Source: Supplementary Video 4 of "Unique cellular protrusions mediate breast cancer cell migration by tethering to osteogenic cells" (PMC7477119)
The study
The authors grow breast cancer cells together with bone-forming (osteogenic) cells, such as osteoblasts and mesenchymal stem cells, and use live imaging and other microscopy to study how the two cell types interact and how the cancer cells move.

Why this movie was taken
It is a close view of individual cells in co-culture. MCF-7 human breast cancer cells carry a red label (probably RFP, as in the related figure) and appear as a red overlay on a grey transmitted-light image. The osteoblasts (OBs) are unlabeled, so they show only in grey; they are probably the human line hFOB 1.19, although the caption does not name the line. No drug or gene knockdown is mentioned. There is a single panel, apparently from an Incucyte S3 live imager. The printed clock runs from 0 to 1 d 3 h 45 min, with about 45 min between frames. The printed scale bar is 200 µm and the field is 0.31 x 0.33 mm.

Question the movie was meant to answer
How do the shape and position of the red cancer cells change over about a day in the presence of unlabeled osteoblasts?

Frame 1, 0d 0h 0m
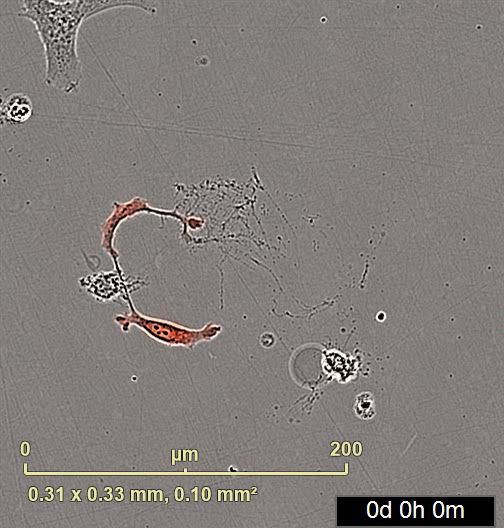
Two cell types share this sparse culture: RFP-labelled MCF-7 breast cancer cells and unlabelled osteoblasts. MCF-7 is a luminal line that usually retains E-cadherin junctions and grows in compact epithelial islands. Osteoblasts spread flat, and they secrete matrix and soluble factors that can alter a neighbour's adhesion and motility. The experiment asks how the cancer cells' shape and position, readouts of actin protrusion, myosin contraction and adhesion turnover, change over a day in this company.

At the start the MCF-7 cells are already far from cobblestone-like. The lower one is a spindle about 65 µm long, with nucleoli visible in its nucleus and a small protrusive tip at each end. A thin strand, roughly 40 µm long, joins it to a curved labelled body above. That body shows no clear nucleus, so this could be two cells linked by a tether or one greatly stretched cell. From it another thin process reaches a beaded meshwork, probably retraction fibres and membrane left by a cell that departed or died, and ends there in a small labelled knob.

One well-spread, granular unlabelled cell, probably an osteoblast, lies at the field's edge, not touching the cancer cells. Several rounded or shrunken granular bodies look dead or dying, including one beneath the strand.

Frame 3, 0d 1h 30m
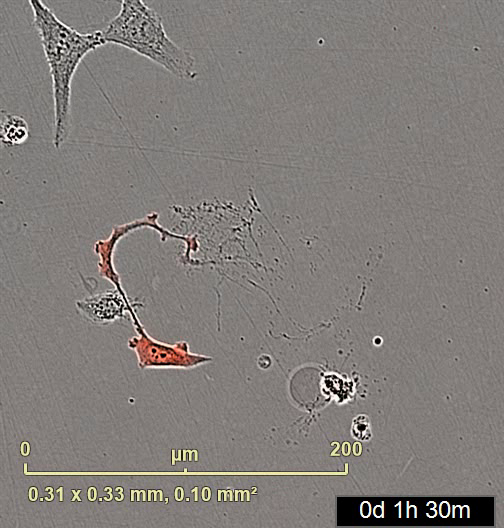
The lower MCF-7 cell is reshaping without travelling: measured against fixed debris (the whole field shifts about 14 µm), its nucleolus-bearing region barely moves, while both ends draw in and its length falls from about 65 to 50 µm. The far end exchanges its ruffled tip for a tapered point by 45 min, and a small new protrusion appears on its flank by 1 h 30. Local actin protrusion is probably continuing while contraction and adhesion release shorten the cell, with no leading edge winning.

The tether holds. The upper labelled body thins into a knobbed process, still without a clear nucleus, which favours one cell with a very long tail, though two cells remain possible.

The osteoblasts are more active. What I called one cell now looks like two joined by a narrow contact; one advances a tapering process about 20 µm, but neither touches the cancer cell. The granular body beneath the tether has put out a thin, smooth lamella, so it may be alive after all.

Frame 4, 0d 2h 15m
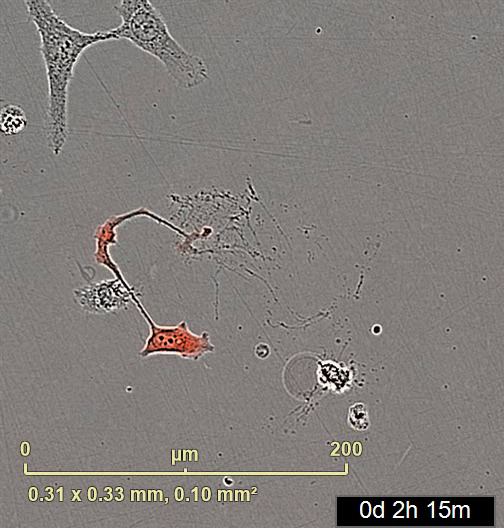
The lower MCF-7 cell has begun to polarise away from its tether. Relative to fixed debris, its nucleus shifts about 6 µm toward the free end and the tether-side margin draws in by about 8 µm, while the tapered tip becomes a broad, ruffled edge that barely advances. This fits a new actin-rich lamellipodium gripping at the front while myosin contraction pulls the nucleus and rear after it. It is the first real hint of a leading edge, though a small one.

The tether stretches from roughly 34 to 41 µm without breaking. Beyond it, the labelled material gathers into a thicker swelling and the process past it loses its knobs and straightens, as if under tension. Its terminal knob extends about 10 µm into the meshwork, so this end is probably still motile.

The two osteoblasts each advance a process by about 10 µm, drawing out the bridge between them. The granular body loses its smooth lamella and looks ragged, so whether it is alive is uncertain again.

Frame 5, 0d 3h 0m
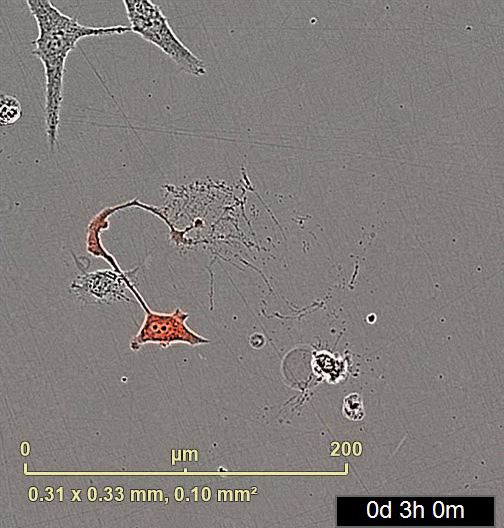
The lower MCF-7 cell gives up the leading edge it had begun to build. Its broad ruffled front collapses into a sharp spike whose tip stays where it was, and its nucleus moves only about 1 µm relative to fixed debris. The tip adhesion probably holds while the lamellipodium around it withdraws. The opposite corner instead grows a small lobe of 2–3 µm. The polarisation I described at 2 h 15 was therefore transient: protrusion is switching among corners, which changes shape without producing travel.

The tether persists at similar length. The labelled swelling beyond it smooths into a crescent, and the process past that now bows where it had been straight, weakening my suggestion of tension there. Its diffuse foot condenses into a compact branched node and the knob draws back about 2 µm, probably as local adhesions rearrange.

The right-hand osteoblast moves away from its partner, tapering as the connecting process is drawn out by roughly 10 µm. The granular body again shows a faint, thin extension, which modestly favours its being alive.

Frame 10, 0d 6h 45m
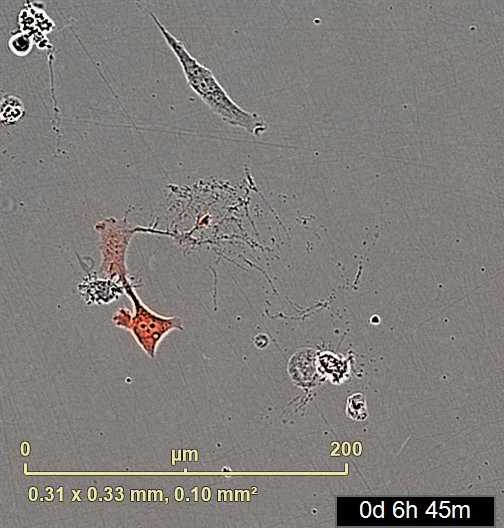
The MCF-7 cell draws its body up beneath its own tail, though more by reshaping than by travel. Its spike lets go by 3 h 45 as the body compacts, and protrusions then switch corners until a ruffled lobe opens beside the tether. Against fixed debris, the nucleus has shifted about 9 µm, mostly sideways to the tail's side, and the tether has shortened from about 41 to 20 µm, because the body's corner moves up and the labelled crescent spreads down over the strand from the other end. That crescent has become a broad, pale sheet, its label probably faint because it is thin. With no clear nucleus, it looks like a lamella on one bipolar cell; actin protrusion and adhesion there may be supplying some pull. The process beyond straightens, consistent with tension, and its knob retracts and re-forms.

One osteoblast separates from its partner and, by 5 h 15, has rounded into a blebbed cluster, leaving a beaded strand; this favours apoptosis over mitotic rounding. A similar departure could explain the meshwork. The other, probably the same partner re-entering, advances its front roughly 50 µm without touching the MCF-7 cell.

The granular body shrinks and becomes spiny, weakening my view that it is alive.

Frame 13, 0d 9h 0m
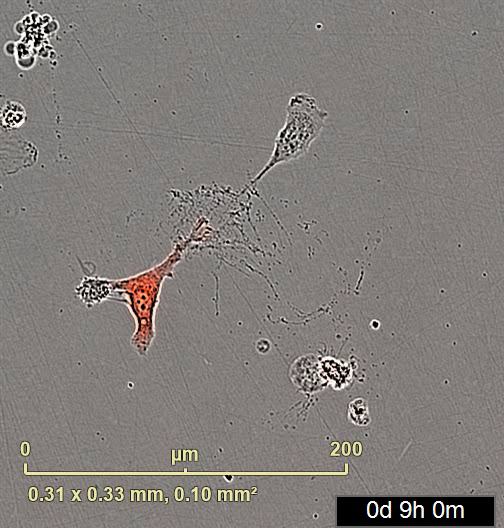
The MCF-7 cell collapses its bent tail and re-polarises toward the meshwork. Its pale sheet narrows and brightens by 7 h 30, as expected of a lamella retracting and thickening, and by 8 h 15 has merged into the body without revealing a second nucleus. This strongly favours one long cell over two. The process now runs straight to the knob, which probably stayed anchored while actomyosin contraction took up the slack. The nucleus has moved about 19 µm net relative to debris, in two steps with a pause between them: about 14 µm toward the granular body as the sheet begins to retract, then about 12 µm meshward in the last 45 min, as the process thickens into a leading arm and the opposite end becomes a tail. A second arm joins the shrunken granular body through thin strands, probably adhesions.

The osteoblast releases its long rear, halving its length by 7 h 30, then turns. Its broad front now faces away from the MCF-7 cell while a tail stays fixed to the meshwork's edge. Both cells therefore contact the same remnants, but not each other. The blebbed cluster swells into more blisters, consistent with cell death.

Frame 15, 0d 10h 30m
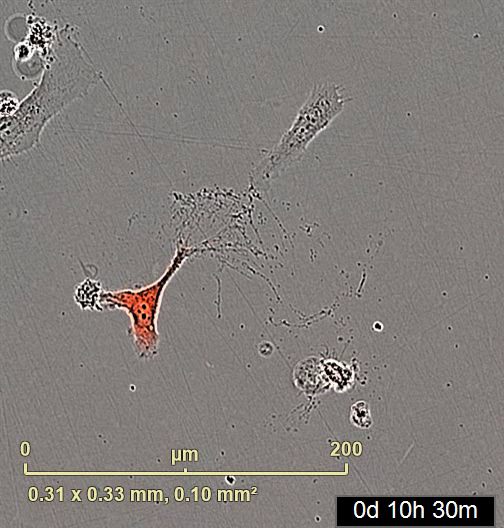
The MCF-7 cell again fails to turn polarity into travel, so my "leading arm" reading at 9 h was premature. At 9 h 45 the tail collapses to a spike and the nucleus shifts about 6 µm toward the granular body, while the knob in the meshwork opens into a small fan. By 10 h 30 the tip has let go and withdrawn about 20 µm to the meshwork's edge, and a ruffled lobe re-forms where the tail had been. The nucleus ends only about 4 µm from its start. Three adhesive corners are probably competing, with retraction at one freeing membrane and actin for another.

A large unlabelled cell, probably an osteoblast, spreads in as a thin sheet. It then swings toward the blebbed cluster, touching it but not the MCF-7 cell. On the way it meets a small rounded granular body that had not moved since the start and shifts it by roughly 8 µm, so it can probably grip and carry loose remains. The other osteoblast flattens, grows spikes at its front and broadens its tail. The cluster's blisters swell and pale, as in late cell death.

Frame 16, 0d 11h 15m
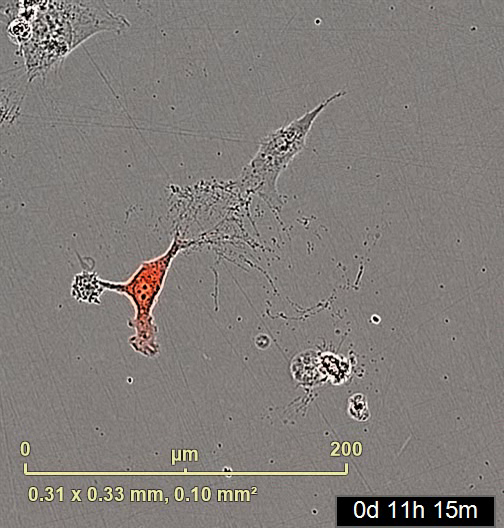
The MCF-7 cell shifts its bulk toward the meshwork while its opposite end protrudes the other way, so it is stretched between rival adhesions. Its nucleus moves about 7 µm meshward relative to debris, but the tip there stays fixed and the arm shortens and thickens, as if actomyosin is hauling the body toward an anchor. The arm to the granular body thins to a stalk without releasing. The ruffled lobe extends about 4–5 µm and becomes a pale fan behind a narrow waist, suggesting continued actin assembly on new adhesions. Reshaping again exceeds clear travel.

The osteoblast by the meshwork reverses polarity: its broad front collapses to a spike, its former tail opens into a lamella at the remnants' edge, and its body shifts toward them. It still does not touch the MCF-7 cell.

The large unlabelled cell withdraws most of its earlier sheet and now overlaps the blebbed cluster, whose blisters are no longer distinct. The small rounded body it had reached is gone from its old site, where only ragged fibres remain, and a body of similar size now sits on the large cell about 45 µm away. The cell has probably carried it there; whether it is stuck to the surface or engulfed cannot be told.

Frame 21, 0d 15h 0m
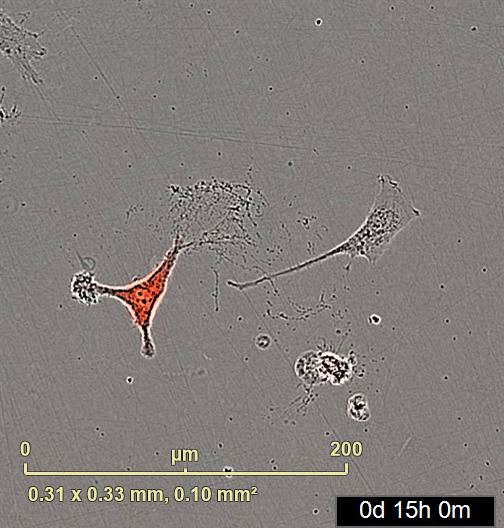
The MCF-7 cell stays pinned at three ends while its contents shuttle between them. Its bulk shifts into the free limb at 12 h and 12 h 45, toward the granular body at 13 h 30, then back, and by 15 h that limb is a thin stalk again. The nucleus ends only 6–7 µm from its start and no tip clearly advances. Adhesions probably hold while alternating contraction squeezes cytoplasm from limb to limb.

The osteoblast travels. Its body moves about 80 µm, passing the meshwork and compacting by 13 h 30, then opens a broad front facing away from the cancer cell. In the last 45 min its rear process lengthens about 35 µm backward into a long tail. Since its tip lies beyond the earlier one, this looks like real outgrowth, not just drag on an anchor. It still stops about 35 µm short of the MCF-7 cell. A beaded strand in its path disappears, probably picked up.

The blebbed cluster is gone from view once the large cell leaves by 12 h 45, and does not return with it. It was probably carried off, attached or engulfed.

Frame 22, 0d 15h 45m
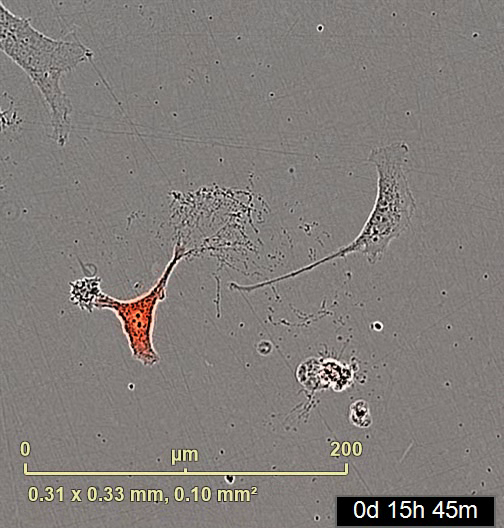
The MCF-7 cell shunts its contents back into the free limb, repeating the shuttling seen from 12 h. Relative to fixed debris, its nucleoli move about 11 µm toward that limb, and the thin stalk of 15 h fills into a broad, ruffled end. The tip itself advances only 1–2 µm. The meshwork arm empties to a strand, yet its foot stays put. Contraction of that arm probably drives cytoplasm and nucleus toward the limb as actin widens its end, though pulling from the free end would look similar. The arm to the granular body splits and its contact slides a few micrometres, so that adhesion is probably rearranging.

The osteoblast by the meshwork turns, extending its front roughly 25 µm while one former front corner retracts. Its long tail neither grows nor clearly retracts, and still does not reach the cancer cell.

The large unlabelled cell, probably an osteoblast, converts its ragged edge into a smooth sheet with two lobes reaching about 30 µm farther in, consistent with renewed actin-driven spreading.

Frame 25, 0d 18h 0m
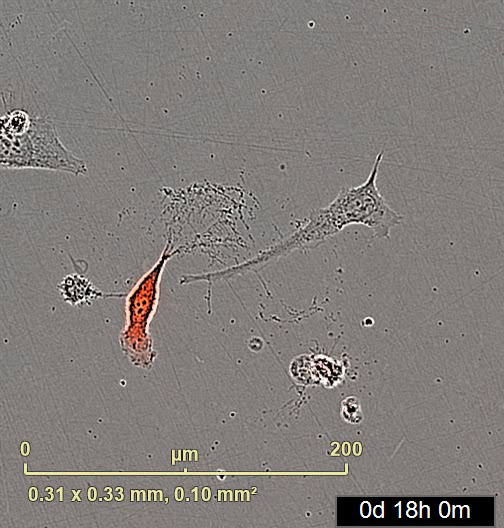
The MCF-7 cell loses bulk from one of its three limbs and becomes nearly bipolar, still anchored rather than migrating. By 16 h 30 its broad arm to the granular body empties to a strand, its free end shrinks to a spike, and its nucleus shifts about 18 µm meshward. Much of that shift reverses by 17 h 15, then partly returns, leaving roughly 11 µm net. The meshwork foot holds, and the free end re-forms as a pale ruffled fan only about 4 µm farther out. Contraction probably still shuttles cytoplasm between persistent adhesions while actin reopens the fan.

The neighbouring osteoblast is reversing polarity. Its former front collapses to a spike, while its tail fills with cytoplasm and advances about 26 µm, fastest after 16 h 30. This supports real outgrowth of the tail, which stops about 13 µm short of the cancer cell. Attraction is possible, but so is chance reorientation.

The large unlabelled cell reshapes its sheet, and by 18 h a single rounded body about 15 µm across sits over it. Its size and form match the small body that vanished from this cell's path at 11 h 15 better than the many-blistered cluster, so the cell may have carried it all along.

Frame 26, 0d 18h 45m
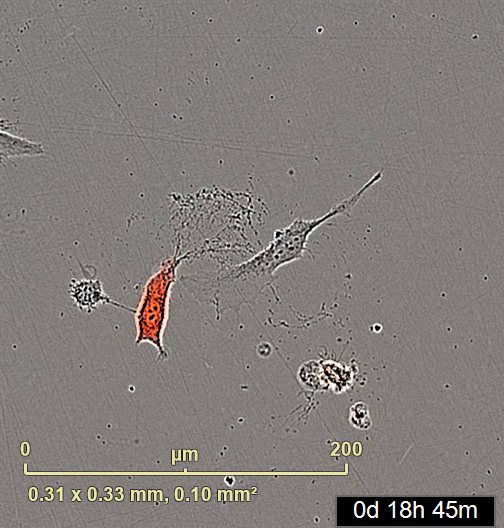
The osteoblast completes its reversal and migrates toward the MCF-7 cell, so the tail I followed at 18 h has become its leading edge. Relative to fixed debris, its nucleus moves about 50 µm along that process while the narrow tip opens into a broad, very thin lamella. The old front collapses to a tapered rear whose end slips about 10 µm. Actin-driven spreading ahead, with rear contraction and adhesion release, would explain this. The sheet now comes within about 3 µm of the cancer cell, but contact cannot be confirmed.

The MCF-7 cell swaps ends again while its nucleus moves only 2–3 µm: its ruffled fan withdraws to a concave edge between two spikes, and the meshwork arm refills into a pale, ruffled lobe behind a fixed foot. The osteoblast's approach could influence this, but similar switching occurred when it was farther away.

The large unlabelled cell withdraws roughly 35 µm and the rounded body leaves view with it, which favours attachment or engulfment over chance overlap.

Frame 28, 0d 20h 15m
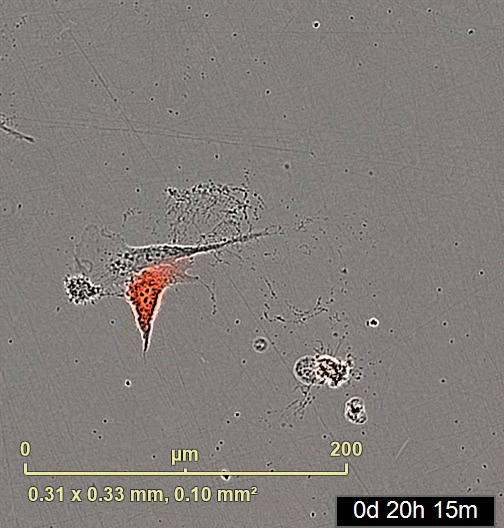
The osteoblast now reaches the MCF-7 cell and slides along it, giving the first likely direct contact. By 19 h 30 it frees its long rear, which draws in about 70 µm, while its body advances only about 20 µm. In the next 45 min the body moves roughly 65 µm, trailing a new tail. Stored rear tension and continued actin spreading in front could explain this burst. Its thin lamella crosses beneath the meshwork and approaches the granular body.

The MCF-7 cell first moves away: its long-held meshwork foot releases, its nucleus shifts about 15 µm and its free end extends similarly. Contact repulsion is possible, but such shuttling occurred before. It then reverses. The nucleus returns about 25 µm, the free end collapses to a spike, and a pale fan spreads along the osteoblast's flank with no visible gap. Adhesion between them is plausible, though overlap without junctions would look the same.

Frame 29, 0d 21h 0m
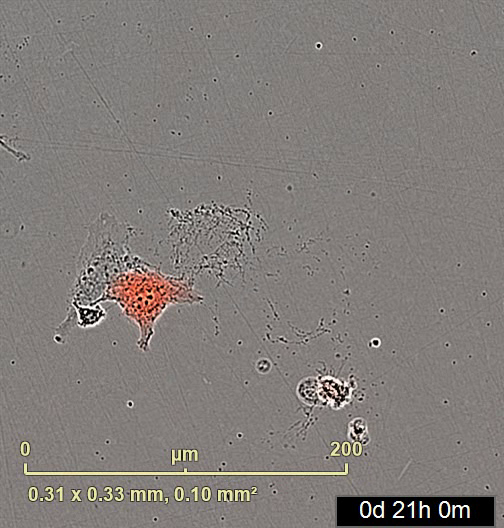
The osteoblast lets go of its long rear again and pulls past the MCF-7 cell, spreading around the granular body. Relative to fixed debris, its tail shortens by roughly 75–80 µm while its body advances about 25 µm. New lamella extends about 20 µm beside the body, and a thin process passes beyond it. Rear adhesion release followed by actomyosin recoil fits this second slip. The granular body shifts about 4 µm, loses its spines and compacts, probably squeezed or tugged by the osteoblast.

The MCF-7 cell keeps abutting its neighbour but is not carried along. Its nucleus moves about 10 µm, mostly toward the space the osteoblast vacated, its free end withdraws about 14 µm from a spike to a blunt, ruffled foot, and its pale fan becomes a thicker arm with the tip fixed. The bright rim fades along the body, suggesting flattening. Any adhesion between the cells must therefore slip or turn over quickly, and simple touching or overlap remains possible.

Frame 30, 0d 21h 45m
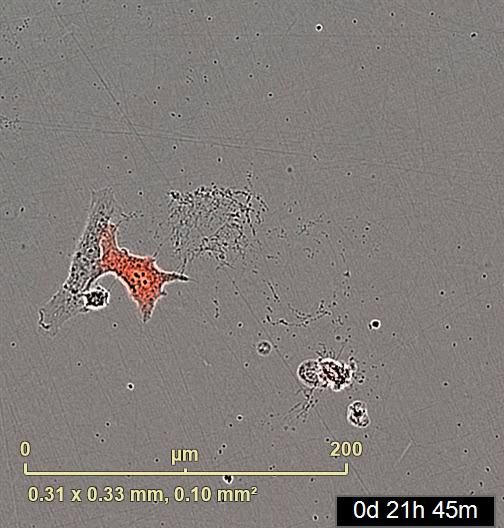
The MCF-7 cell is now protruding along the osteoblast while giving up ground elsewhere. Relative to fixed debris, a labelled arm extends about 20 µm up the osteoblast's flank, into space the neighbour has just uncovered, and stays pressed to it without a visible gap. The meshwork arm thins to a spike, its tip drawing back about 8 µm, and the free end withdraws about 6 µm. The bright rim returns, suggesting the body is thickening under contraction. Yet the nucleus shifts only about 4 µm toward the osteoblast, so this is chiefly reshaping. Adhesion to the osteoblast could stabilise the arm, as could tracks it left on the substrate; chance switching among corners remains possible.

The osteoblast pulls off the cancer cell's upper side and narrows into a spindle, while its thin process past the granular body widens into a broad lamella and advances roughly 10 µm. The granular body is displaced about 4 µm toward the cancer cell, probably passively.

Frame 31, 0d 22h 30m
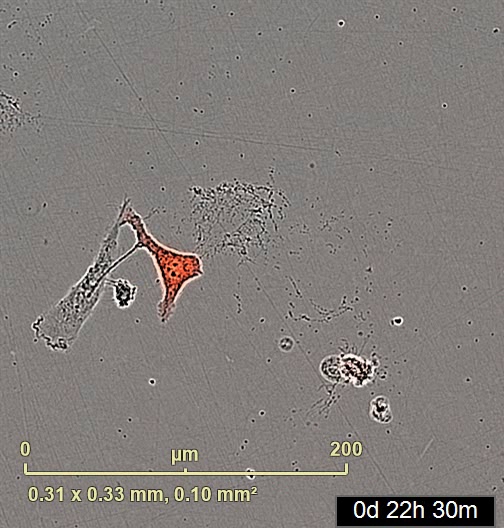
The MCF-7 cell and osteoblast pull apart but stay joined at two places, which favours real adhesion over the simple overlap I allowed at 21 h. Relative to fixed debris, the osteoblast advances its broad, ruffled front about 15–20 µm away from the cancer cell while its rear narrows to a spike and draws in about 8 µm. The MCF-7 nucleus moves about 5 µm the other way, so a gap opens along most of their former contact.

Across that gap runs a straight strand about 25 µm long, apparently taut because the cancer cell's edge peaks where it begins, and it continues as a dark line over the osteoblast's body. It lies close to where the cancer cell's lobe overlapped the osteoblast 45 min earlier, so it is probably a fibre drawn out of that lobe. It carries no measurable label, however, so its source is not proven, and attachment to the substrate beneath the osteoblast is still possible. The labelled arm thins yet creeps about 8 µm farther to the osteoblast's tail, keeping contact there.

Elsewhere the meshwork-side spike withdraws about 5 µm into a blunt lobe, and the free end advances 3–4 µm. The granular body separates from the osteoblast, trailing thin strands.

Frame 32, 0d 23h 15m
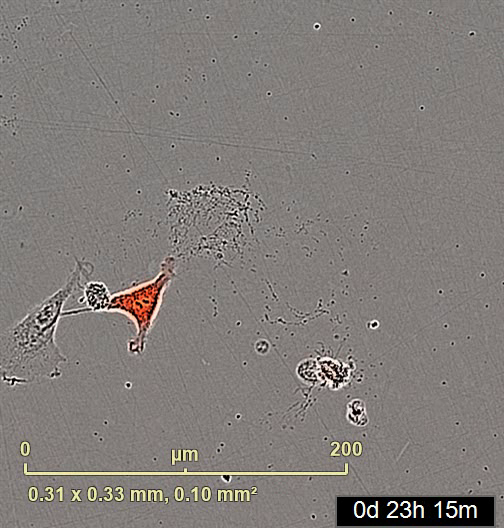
The MCF-7 cell loses one link to the osteoblast, keeps the other and now moves with it. Relative to fixed debris, its labelled arm lets go and withdraws nearly 60 µm to a short point beside the granular body, while the nucleus moves about 20 µm and the free end advances about 17 µm, ending in a ruffled bulb on a narrow neck. A pale labelled process still reaches the meshwork's edge, about where the blunt lobe ended before, so it is probably a retained adhesion being drawn out behind the body.

The osteoblast's nucleus travels about 20 µm in a similar direction. Its front broadens, and its tail draws in about 40 µm, consistent with adhesion release at the rear.

The connecting strand has swung sideways by roughly 35 µm yet stays straight, passing along the granular body. If it is the same strand, this argues against the substrate anchoring I allowed at 22 h 30 and favours cell-to-cell attachment. The osteoblast may be towing the cancer cell, but protrusion at the cancer cell's free end, or recoil of its arm, could also explain its movement.

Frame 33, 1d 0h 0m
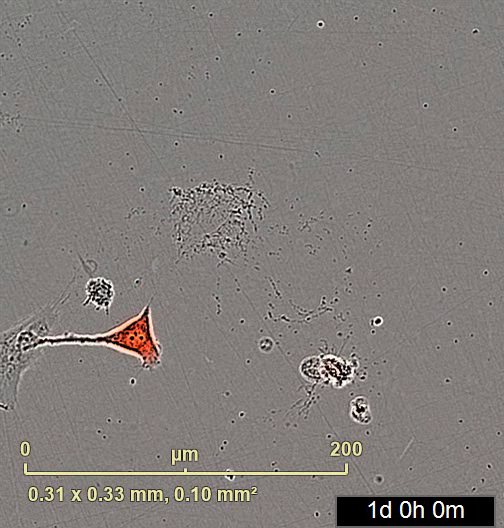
The MCF-7 cell now moves with its body, and its link to the osteoblast thickens instead of breaking. Relative to fixed debris, its nucleus shifts about 22 µm after the meshwork process lets go and draws in by over 30 µm to a spike, while the ruffled bulb advances about 14 µm and opens into a broad foot. Rear release with actin-driven spreading ahead fits this. The osteoblast end of the strand sweeps sideways by a similar amount, so the pair travels roughly in parallel. But the cancer cell hardly moves along the strand, which gives little support for the towing I suggested at 23 h 15.

The strand sweeps clear of the stationary granular body and lengthens to about 40 µm. That further supports cell-to-cell attachment. Its thick root merges smoothly with the cancer cell, and faint label follows it nearly to the osteoblast, so it is probably a process drawn out of the cancer cell.

The osteoblast moves roughly 20 µm, partly out of view, trailing faint fibres.

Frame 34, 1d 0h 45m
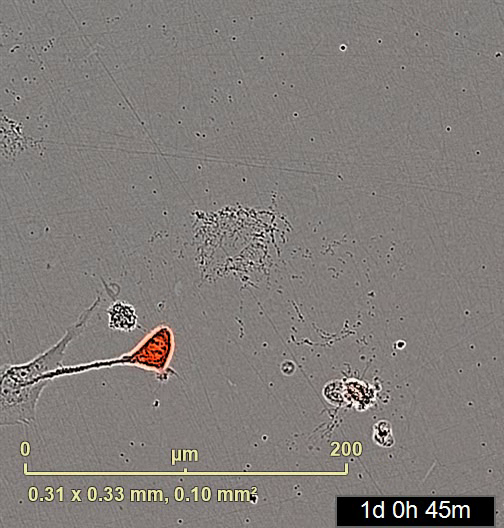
The osteoblast moves off faster than the MCF-7 cell follows, so the strand joining them lengthens instead of towing the cancer cell with it. Relative to fixed debris, the osteoblast's nucleus shifts roughly 20 µm, while the strand's root moves only about 2 µm. The strand reaches more than 50 µm to the osteoblast's edge and continues visibly across its body. It could be stretching, or elongating by growth along the neighbour, and it may lie over or under that cell.

The MCF-7 cell contracts, halting the travel I described at 1 d 0 h. Its broad foot draws in about 10 µm to a ruffled knob trailing thin fibres, its meshwork-side spike is absorbed into a smooth rounded edge, and its body shifts about 8 µm toward the granular body. The brighter rim and denser label suggest thickening as adhesions release.

The osteoblast's faint trailing fibres are replaced by a filled, tapering tail with its tip near the same place, probably still anchored. The granular body loses its spines without moving.

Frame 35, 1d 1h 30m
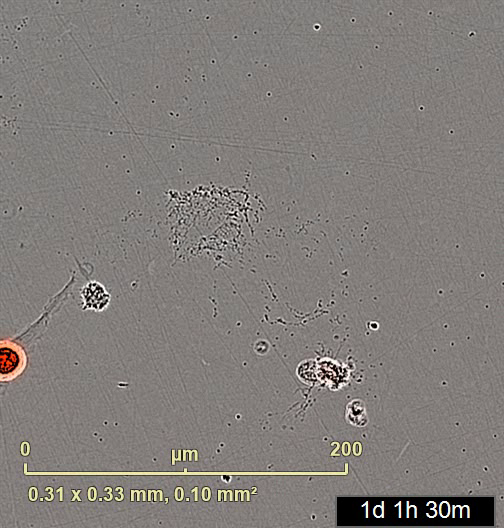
The MCF-7 cell lets go of its old site and shoots along the strand toward the osteoblast, its largest displacement so far. Relative to fixed debris, its centre moves about 75 µm in one interval, almost exactly in line with the strand, and ends near where that strand crossed the osteoblast. The long strand is no longer visible, and the cell, partly cut off by the field's edge, has become a compact, bright-rimmed sphere. The knob-like foot and its fibres have gone too.

The last substrate adhesion probably failed, letting stored tension and actomyosin shortening reel the body toward an anchor on or beneath the osteoblast. This revises my conclusion at 1 d 0 h 45 that the strand lengthens instead of towing: lengthening probably loaded it. Whether the osteoblast pulled or the cancer cell's own arm contracted is unresolved. Rounding fits detachment: in Supplementary Video 5 of the same study, a tethered MCF-7 cell frees its far end, rounds up on an osteoblast within about half an hour and rides there undivided for hours. Mitotic rounding remains possible.

The osteoblast is almost entirely out of view, its filled tail thinned to fibres with the tip still fixed. The granular body stays put, so it was not the anchor.

